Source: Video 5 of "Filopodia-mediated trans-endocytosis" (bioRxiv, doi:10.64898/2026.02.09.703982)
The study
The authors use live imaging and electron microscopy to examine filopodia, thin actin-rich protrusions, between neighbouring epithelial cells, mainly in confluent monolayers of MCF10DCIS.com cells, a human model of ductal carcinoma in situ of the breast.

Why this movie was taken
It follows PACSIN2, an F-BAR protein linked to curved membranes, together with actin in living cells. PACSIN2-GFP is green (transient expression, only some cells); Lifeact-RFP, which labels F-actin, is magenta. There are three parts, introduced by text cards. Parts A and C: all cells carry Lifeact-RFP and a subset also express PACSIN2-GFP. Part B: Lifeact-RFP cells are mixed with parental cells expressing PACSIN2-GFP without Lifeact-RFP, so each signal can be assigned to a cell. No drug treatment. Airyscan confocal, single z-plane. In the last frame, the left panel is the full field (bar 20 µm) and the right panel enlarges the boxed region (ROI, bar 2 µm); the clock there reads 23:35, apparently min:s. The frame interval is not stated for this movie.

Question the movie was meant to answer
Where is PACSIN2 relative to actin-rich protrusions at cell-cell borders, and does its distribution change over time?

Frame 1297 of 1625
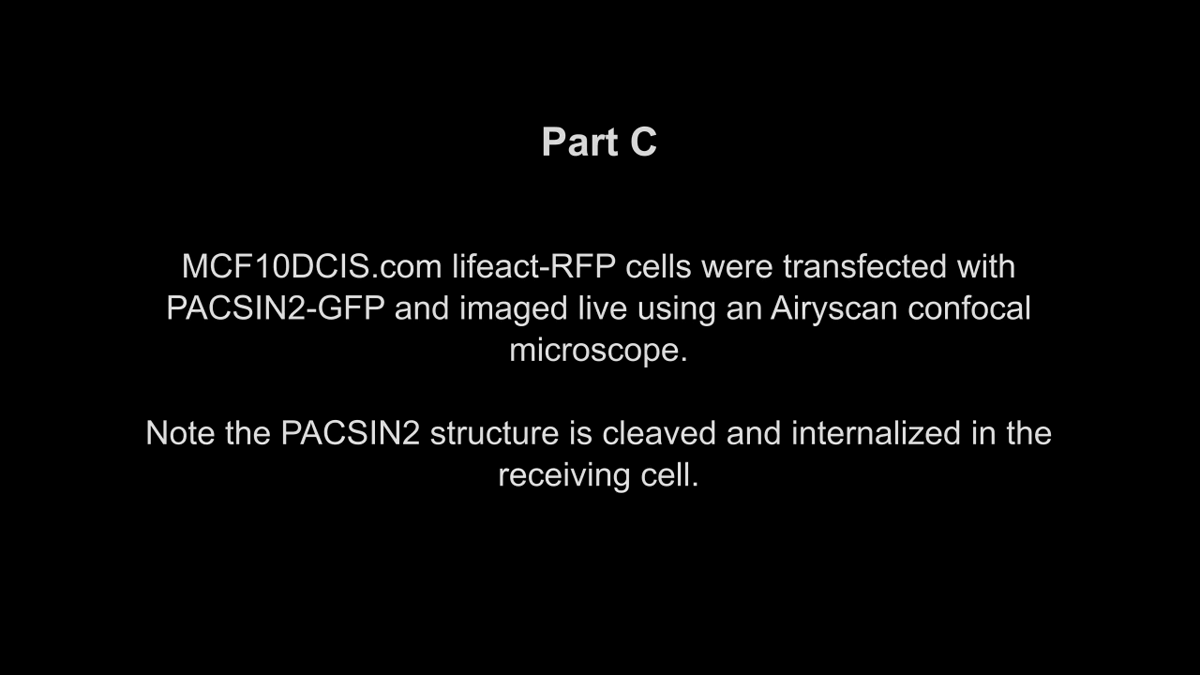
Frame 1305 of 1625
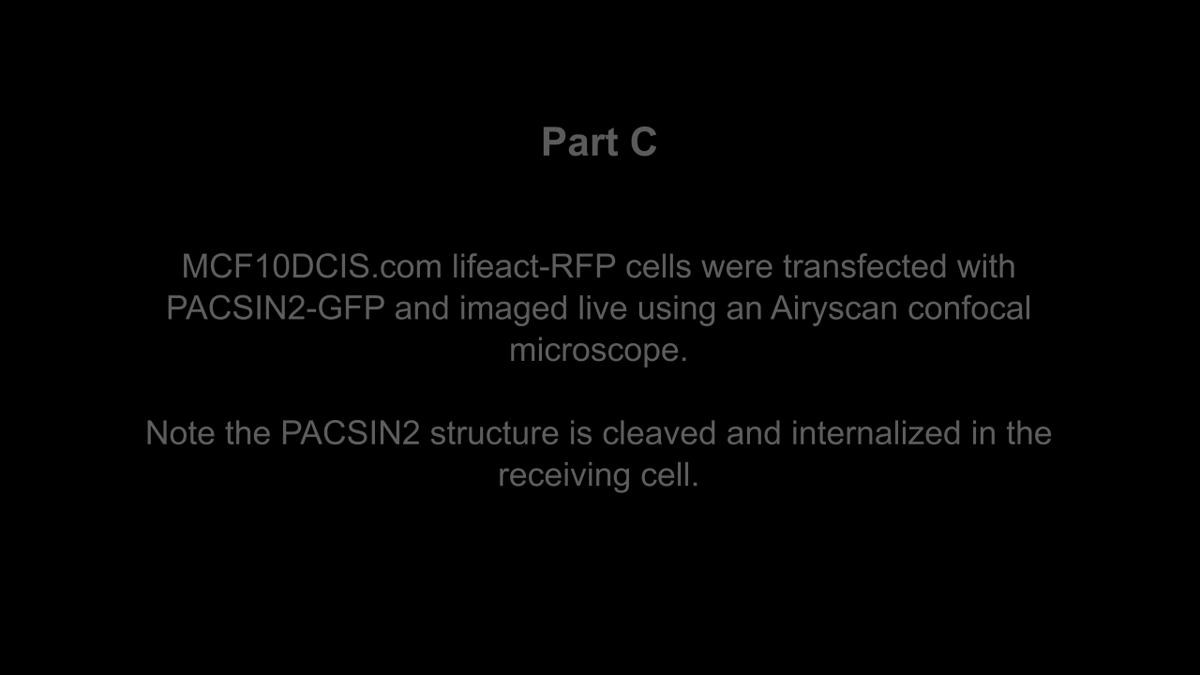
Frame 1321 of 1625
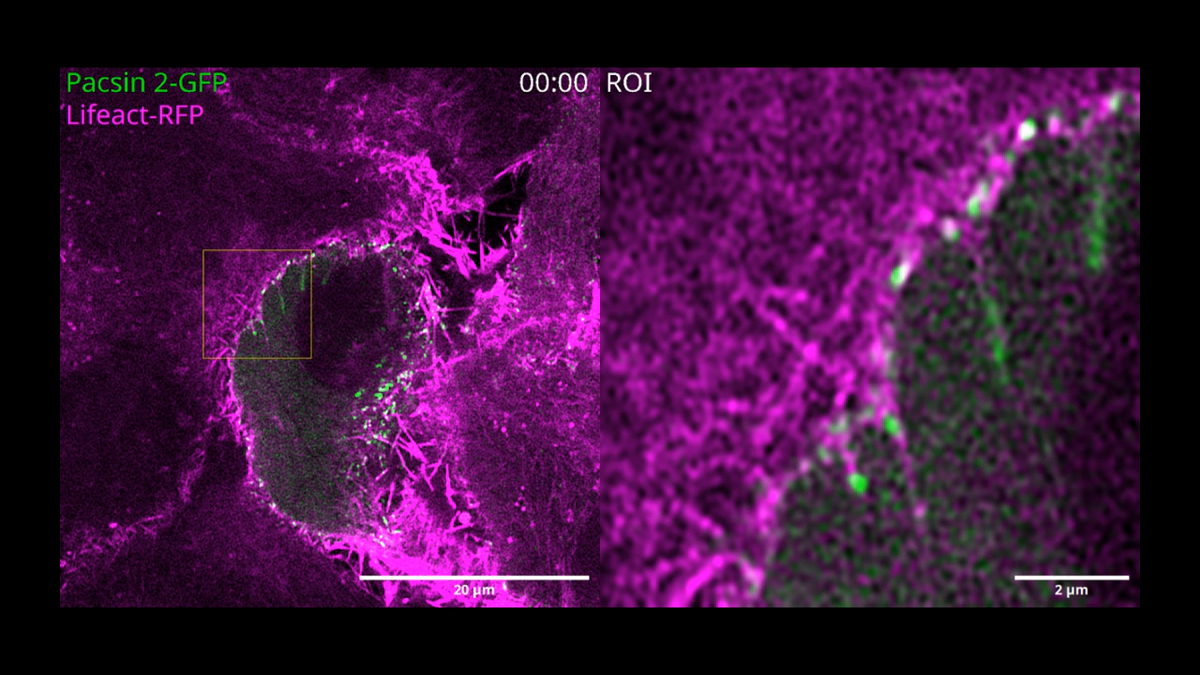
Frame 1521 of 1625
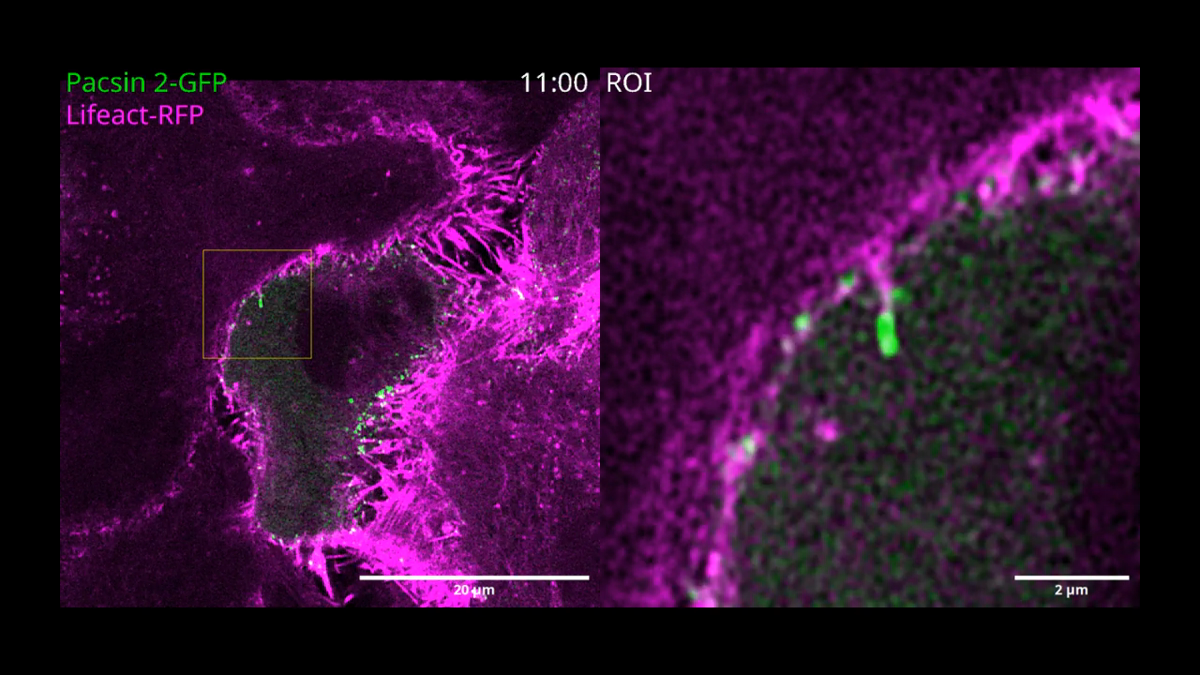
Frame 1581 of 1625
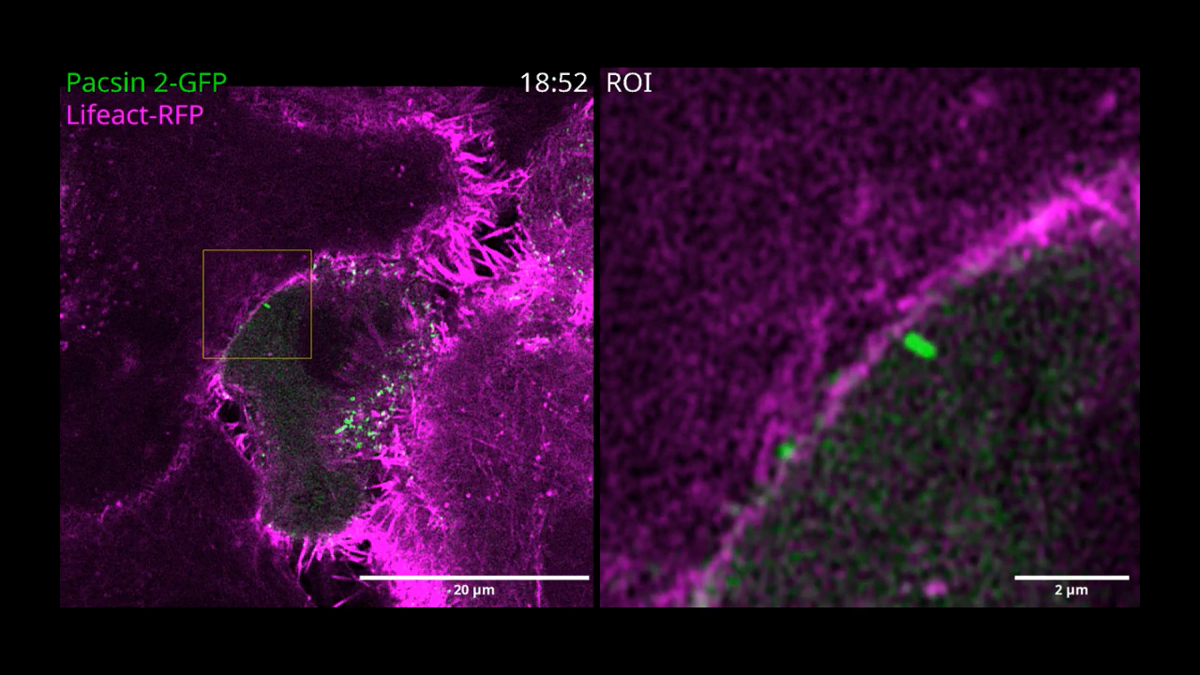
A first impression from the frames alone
The receiver's sleeve seems to empty of actin before it breaks. Seen: the PACSIN2 coat lengthens from about 1.9 to 2.9 µm by 06:17 while Lifeact fades from all but its proximal part. At 07:04 a Lifeact-containing stub is separated by about 0.8 µm from a deeper body with no Lifeact above cytosol. The authors' card states cleavage and internalization; loss of actin before the break is the extra point. Inference: the finger withdraws or depolymerizes inside a coat-stabilized tube, and the receiver then severs mostly its own empty membrane. That would be ordinary tubule scission, needing no cut through the neighbour, so little neighbour material need be transferred. Alternatives are a thinned finger below Lifeact detection, local uncoating, or a bend out of the plane. Part B's first finger behaved differently: its coat dispersed while an actin stub remained.

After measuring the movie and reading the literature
One neighbour-cell sleeve lost actin before it broke
In one of the two separations filmed, the outer part of a PACSIN2-coated finger in a receiving cell had lost detectable actin in the last frame before it broke, while in the other actin was still there, and the film cannot show whether the sender's membrane had left.

When a filopodium pushes into a neighbouring cell, the receiver wraps it in a tube coated with PACSIN2. One such tube breaks in this movie. Had the filopodium's actin already left?

The movie carries no sender membrane marker, no depth and no perturbation, so an empty tube, or a cause of the break, cannot be tested. What can be tested is the order of actin loss and separation, and it holds in 1 of 2 separations.

In the first, actin at 0:47 and 1:34 ran through the short coat and beyond its tip. The coat lengthened to nearly 3 µm, while Lifeact in its outer two thirds fell from about 57 units above cytosol to 12-23, and to none at 6:17, the last image before the break. The base stayed bright. At 7:04 a stub and a deeper body were separated by a gap without PACSIN2 above cytosol, and the body had no Lifeact above cytosol. A weak actin residue the first reader missed lasted until 5:30, so complete loss rests on one image. Bleed-through and bleaching were tested and do not explain it. In the second separation, distal Lifeact was clear in the last attached image and still detectable in the separated bulb.

The best account of the first event is retreat or disassembly of sender actin inside a coat-held tube, then a break near the new actin end. Video 6, fixed and three-dimensional, shows one sleeve whose actin stops at the neck and whose distal bulb has none, so the state is plausible and already described. The step to "mostly empty membrane, little transfer" is not supported. The paper places MYO10 at the far end of PACSIN2 fingers, films a MYO10-labelled tip detaching in a receiver, and finds two membranes in 56% of 47 internalised tips. Those tips were chosen by a sender marker, so empty carriers are not excluded. Faint Lifeact in the gap leaves room for a tether.

Other evidence weakens any rule: one finger in part C and one rod in part A were poor in actin and faded without a seen break, and in part B the coat dispersed with actin present.

Fig. 3D prints this event as a merge; Fig. S5 shows actin-filled fingers only. I found no statement of the time order. The nearest outside work, on Listeria spread, shows recipient tubes closing with or without an intact donor membrane. What remains new is one measured sequence. It bears on scission versus retraction, which the authors leave open, but one event cannot settle it.

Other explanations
1. Actin-depleted but membrane-filled sender tube, so both membranes are taken up (about 0.5, included in the 0.7 above). FOR: MYO10 at the distal end of PACSIN2 fingers (Fig. 4A,B); Video 7 shows a sender MYO10 tip detaching within the receiver; of 47 internalised tips, 56% show two membranes and 81% a lumen (Fig. 6E); Dyngo-4a lowers transfer. AGAINST: those tips were selected by the sender marker, so empty carriers would be missed; 44% did not show two clear membranes.
2. Fully empty receiver tube severed (the reader's reading, about 0.2). FOR: distal tube and body at cytosol level. AGAINST: Lifeact does not report membrane; residue until 5:30; the second bulb retained Lifeact.
3. Core too thin to detect, or tilted out of plane (about 0.2). FOR: residue wavers between z 2.9 and 7.4; a single plane. AGAINST: PACSIN2 stays bright along the same line at 6:17.
4. Local uncoating or a bend instead of a break (about 0.1; concerns the break, not the actin). FOR: no membrane marker. AGAINST: gap PACSIN2 at cytosol level, body shorter and rounder, fading over the next two images.
5. Crosstalk, compression, bleaching or clock artefact (under 0.05): checks.

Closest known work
The source paper itself is nearest (Fig. 3B and 3D, opened): actin-free distal sleeve and breakage reported separately.
PMC12421892 (opened by search passages, not in full): Listeria protrusions with donor and recipient membranes in separate colours every 45 s. They resolve into a double-membrane vacuole as the tail is lost, or, after donor membrane rupture and collapse, into a recipient-membrane-only vacuole. Same: a recipient tube closes around a neighbour's protrusion, with or without an intact donor membrane. Different: bacterial, no actin timing, and driven by bacterial lysins.
Abstracts only: PMC6974566 and PMC8593688, caveolin-rich invaginations around Listeria protrusions; PMC12165337, Shigella bodies still tethered by membrane, a warning about apparent gaps; PMC3946293, VE-cadherin trans-endocytosis with transfer of neighbour cytoplasm.
From memory only, not found by a check: actin disassembly as a requirement for Listeria protrusion resolution; if right, this kind of step is known.
Left as new: the measured order, actin loss then break, in 1 of 2 filopodial events.

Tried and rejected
Against the reading: (a) second separation keeps Lifeact (z 6.0 before, 3.0 in the bulb); (b) residual Lifeact until 5:30 in the main event, so complete loss is one image; (c) Lifeact in the gap slightly above the null 95th percentile; (d) a second part C finger was at background Lifeact (z -1.4 and -0.5 at 1:34 and 2:21) and faded without a seen break; (e) the part A rod at frame 451 (+5 to +13) also vanished without visible fragments; (f) in part B the coat dispersed while actin remained. So actin loss looks neither sufficient nor, in this small sample, necessary.
Rejected artefacts: bleed-through or colour compression, bleaching, duplicate frames.
Not usable: late rods at 16:30 and 18:52 are at background Lifeact, but their origin was not traced. For the 0:47 point of the second finger the mask was only 32 pixels. In a check the long object near y=577 is the scale bar.
Correction to my first version: 56% is two membranes and 81% is lumen, and Video 6 is now viewed.

